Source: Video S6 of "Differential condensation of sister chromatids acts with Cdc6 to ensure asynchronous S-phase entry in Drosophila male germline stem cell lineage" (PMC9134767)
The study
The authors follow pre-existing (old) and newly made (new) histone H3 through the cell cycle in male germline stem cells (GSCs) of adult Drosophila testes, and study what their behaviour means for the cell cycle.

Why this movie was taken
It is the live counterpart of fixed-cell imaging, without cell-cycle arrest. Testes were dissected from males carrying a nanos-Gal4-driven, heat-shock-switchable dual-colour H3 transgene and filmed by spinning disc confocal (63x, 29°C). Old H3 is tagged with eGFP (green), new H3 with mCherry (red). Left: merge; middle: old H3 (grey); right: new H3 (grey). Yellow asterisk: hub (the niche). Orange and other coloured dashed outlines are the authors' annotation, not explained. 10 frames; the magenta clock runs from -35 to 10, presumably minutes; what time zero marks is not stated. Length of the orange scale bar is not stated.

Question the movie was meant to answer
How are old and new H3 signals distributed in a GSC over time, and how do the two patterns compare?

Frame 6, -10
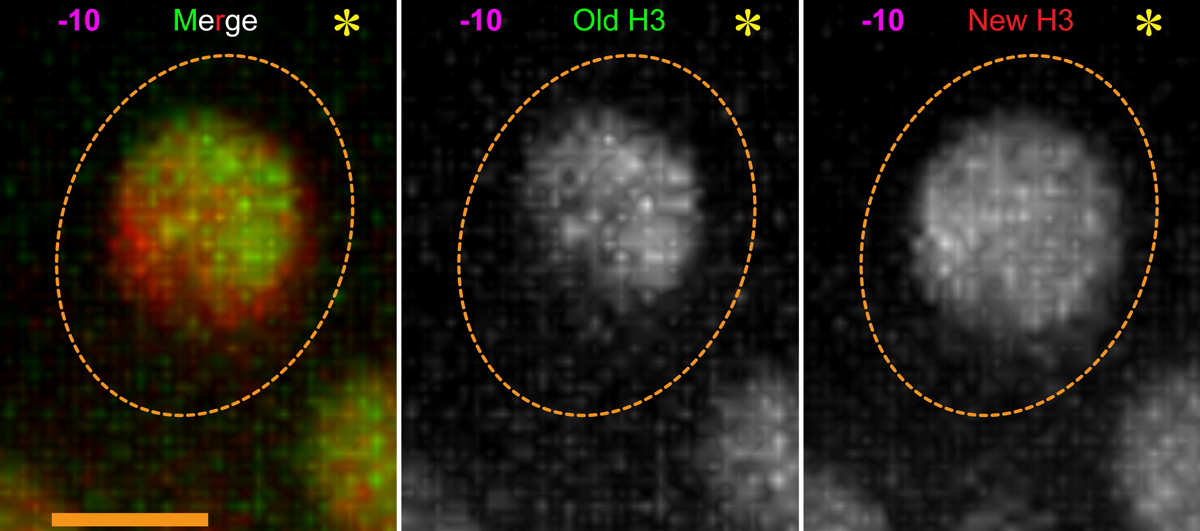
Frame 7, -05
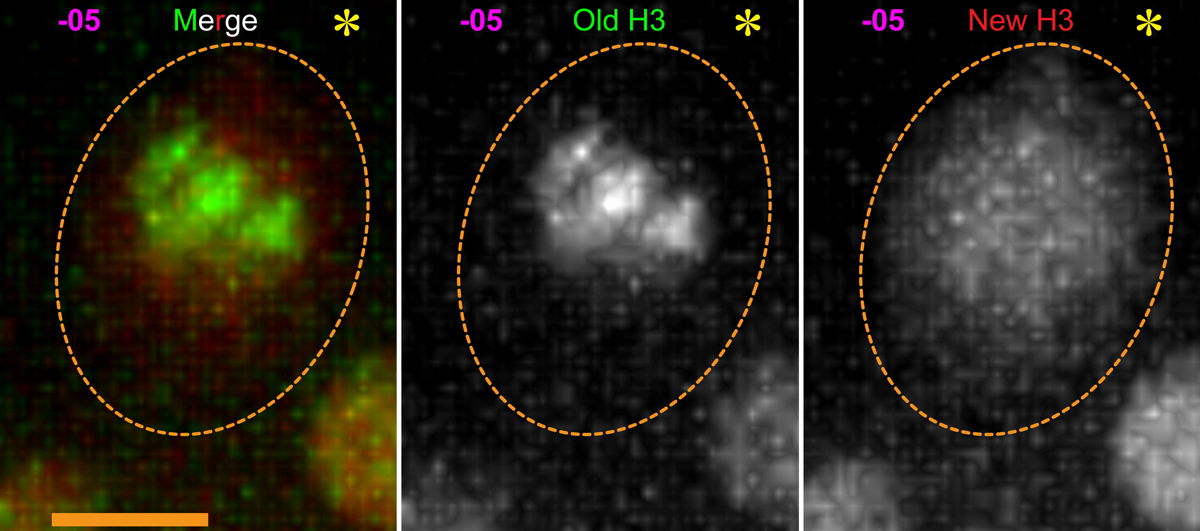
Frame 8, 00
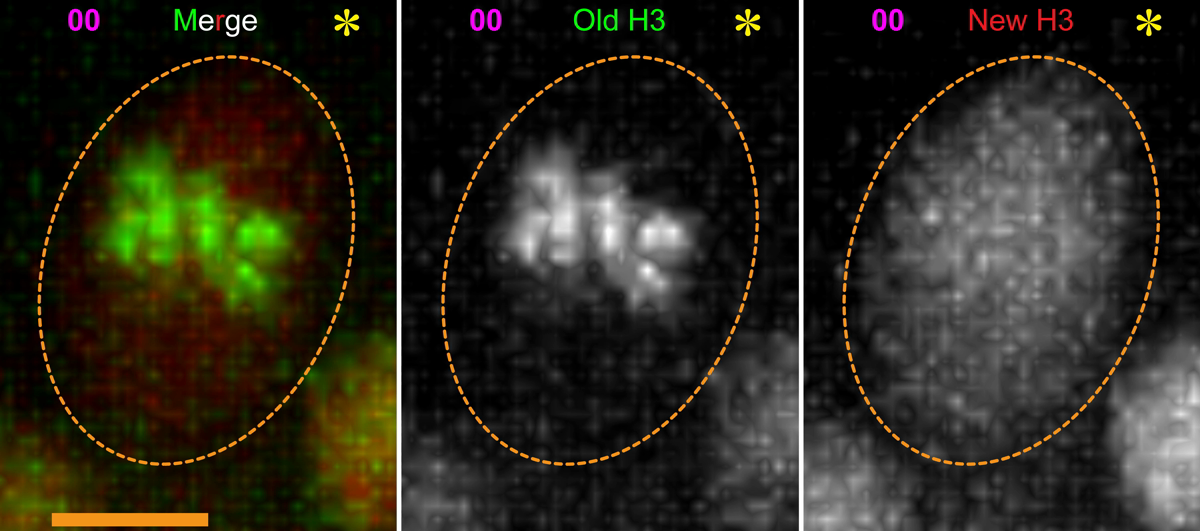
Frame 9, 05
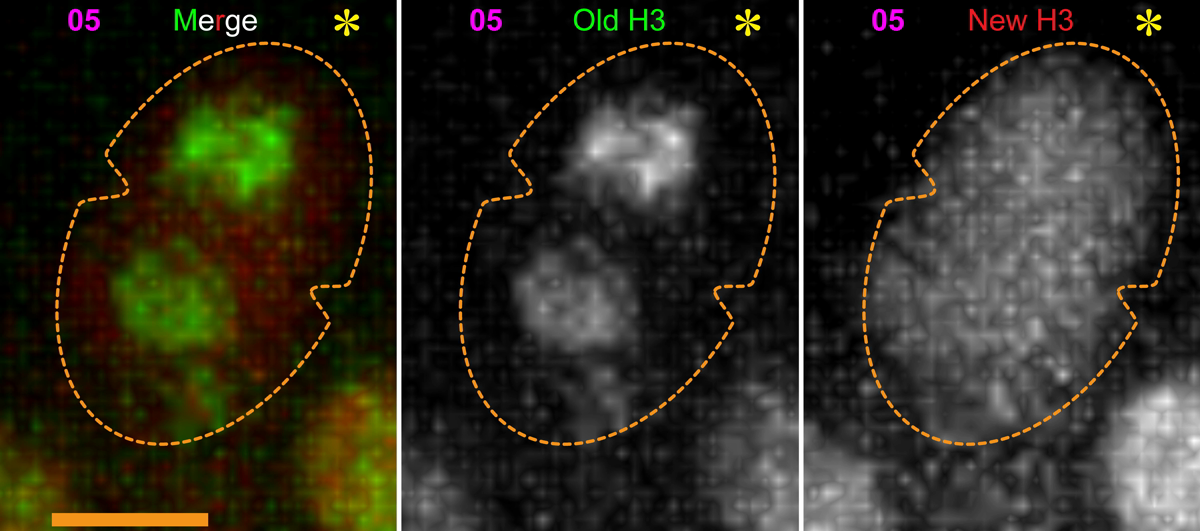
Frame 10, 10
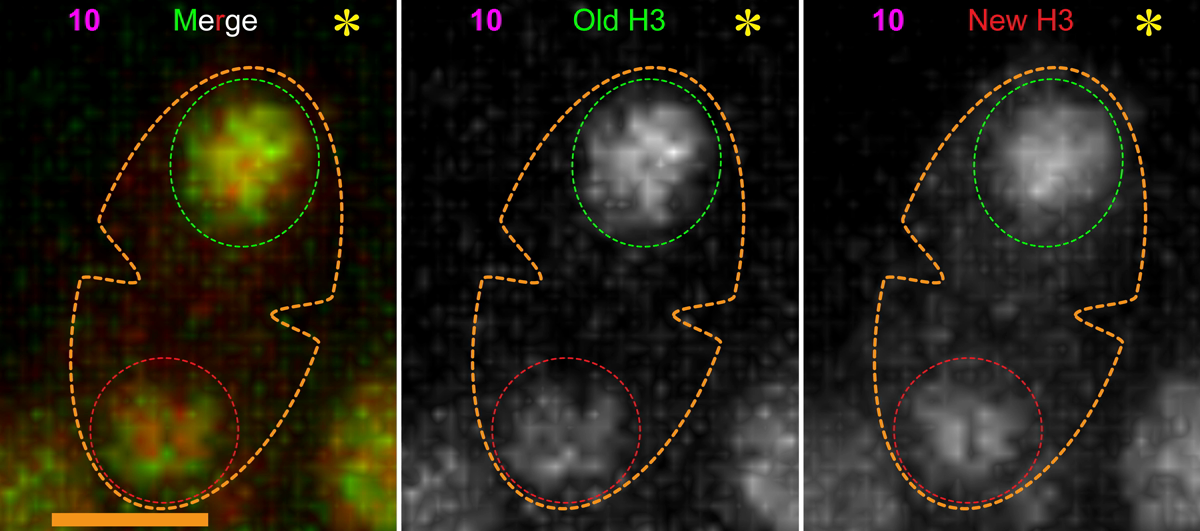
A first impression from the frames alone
New H3 leaves the nucleus at mitotic entry, is barely detectable on old-H3 chromosomes at metaphase, and returns to both daughter nuclei. Frames: between -10 and -05 old H3 gathers into bright clumps while new H3 loses its nuclear edge and spreads. At 00 and 05 new H3 fills the cell with no clear copy of the chromosomes, and by 10 it is in two nuclei. Knowledge: nucleosomal H3 stays on condensed chromosomes, and canonical H3 enters chromatin mainly in S phase. Inference: most new H3 here was soluble, as in a first mitosis after the switch without a full S phase. That limits what the cell can say about old and new H3 condensing or segregating differently, because late condensation of new-H3 chromatin should still show new H3 on the chromosomes at 00. It also suggests a stem cell can carry a large free H3 pool through G2 and mitosis, possibly because of transgene expression.

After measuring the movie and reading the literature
Most new histone floats free during division
In the one dividing fly stem cell filmed here, most newly made, tagged histone H3 spreads through the whole cell when the nucleus opens and is back in both daughter nuclei ten minutes after metaphase, so it is probably mostly free protein, although no test for free protein was done on this cell.

The claim most in need of a test, that new H3 here is soluble, was not tested: there is no FRAP, extraction, DNA marker or S-phase label for this cell. The related test in the paper counts partly against a free-pool-only account: in fixed GSCs the compaction difference survives clearance buffer (Figure S2J).

What is seen, in 1 of 1 dual-colour stem cell movie, matches the reader. Until clock -10 new H3 has a nuclear edge. From -05 to 05 old H3 stays about 6-fold above its surroundings while new H3 is only 1.27-1.46-fold and reaches the cell outline; at 10 it is concentrated in both daughters. At 00 about 70% of the red lies outside the old-H3 chromosomes (derived). In 1 of 1 spermatogonial movie the same tag marks chromosomes 5- to 9-fold, in 11 of 11 frames.

Some measurements go the other way. A weak copy of old H3 in red stays above zero at -05, 00 and 05 (slope 0.11-0.15). It could be bleed-through or bound H3, and it cannot reveal new-H3 chromatin lying beside old. Red is about twice as bright centrally as near the edge at 00, and the on-chromosome value is near the top of the shifted-mask range. A loose chromatin fraction under the haze is therefore not excluded. Red display gain also shifts, so only within-frame ratios are used.

I infer, at 0.85, that most red in this cell is non-chromosomal at metaphase and anaphase: loose chromatin would not be expected to reach the outline, and at anaphase compact chromatids should show a red copy, yet neither clearly does. The cause is open. A first mitosis without S phase fits a rule Chen states in print, but the protocol targets the second mitosis and new H3 is low after one cycle. Transgene excess is at least as likely; hazy S1 is weak support. In other GSCs the group measured new H3 at anaphase and telophase (n = 29), so I do not generalise.

The source already prints the pattern (Figures 2I-J, S2B, S2F-I) and says free new histones may raise the live compaction value. Release of nucleoplasmic H3 at envelope breakdown is known in fly embryos. What remains is a measured caution from one cell: a thresholded area counts haze as chromatin. By Otsu, new H3 covers 2.7 times the old-H3 area at 00 (derived).

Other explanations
1. Loosely condensed new-H3 chromatin (authors' main reading) explains most of the live red. For: broader new than old H3 within Hoechst signal in cleared fixed GSCs (Fig 2B-E); Fig S2J; central red brightness here. Against: signal to the cell outline; no chromatid copy at anaphase. About 0.10. A minor loose fraction under the haze is quite possible and not excluded.
2. First mitosis after the switch, without a full S phase (reader's cause). For: genome-wide H3 incorporation needs a complete S phase; Chen says a G2 switch makes the next mitosis unsuitable. Against: protocol targets the second mitosis, 22-25 h; new H3A31S at 12 h is undetectable or low, described as like WT H3, whereas red here is clear (display scale unknown). Conditional on a soluble pool, about 0.35; untested.
3. Second mitosis with transgene excess over modest nucleosomal red. For: hazy single-colour S1, weak. Against: little red on chromosomes for a cell that replicated with new H3. Conditional, about 0.5; untested.
4. Bleaching, defocus or display gain as the cause. Gain does shift, but within-frame ratios and the return at 10 argue against. About 0.03.
5. eGFP bleed-through as the source of the residual slope. No single-label control available. About 0.4.

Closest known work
Nearest opened: PMC9134767 (source; long sections). Same cell, same diffuse new H3, free new histones acknowledged; it reads the spread mainly as less condensed new-H3 chromatin. Left as new: only the measured within-frame course in this one cell (2.07, 1.44, 1.46, 1.27, 2.36) and the caution that follows.
PMC13148224 (NASP, fly embryo; passages): loss of non-chromatin-bound nucleoplasmic H3.2-Dendra2 at envelope breakdown; same mechanism, other cell type; cites Shindo and Amodeo 2019 (not opened).
PMC12993947 (Chen 2026 letter; opened): a G2 switch makes the next mitosis inappropriate, citing Tran 2012 fig 3K; general, not this movie.
PMC9640340 (STAR Protocols; passages): same assay, second mitosis at 22-25 h.
PMC10174566 (PLoS Biol 2023; passages): second-mitosis live imaging, new H3 1.27-fold GSC-biased at anaphase/telophase (n = 29); implies chromosomal new H3 can be measured in other GSCs, which counts against generalising from this cell.
PMC12993950 (reply to Chen; opened): disputes asymmetry with endogenous H3.
PMC10317187 (review; passages): nothing on this.
Not available: PMC3532436 (Tran 2012), PMC12595462 (Li 2025).

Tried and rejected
First cell mask failed at clock 10; replaced by a convex hull. Enrichment against distant cytoplasm (2.03 at 00) replaced by a local ring, mask-shift null and shape-model regression, because cell thickness biases it. Fine-scale r alone rejected: also low in G2. Total red over time rejected: gain shifts. Reading the 8% as a ceiling on bound new H3 rejected on review, since the slope only sees new H3 that copies old H3. Daughter asymmetry of new H3 at 10 (100 vs 85, one view) not pursued.

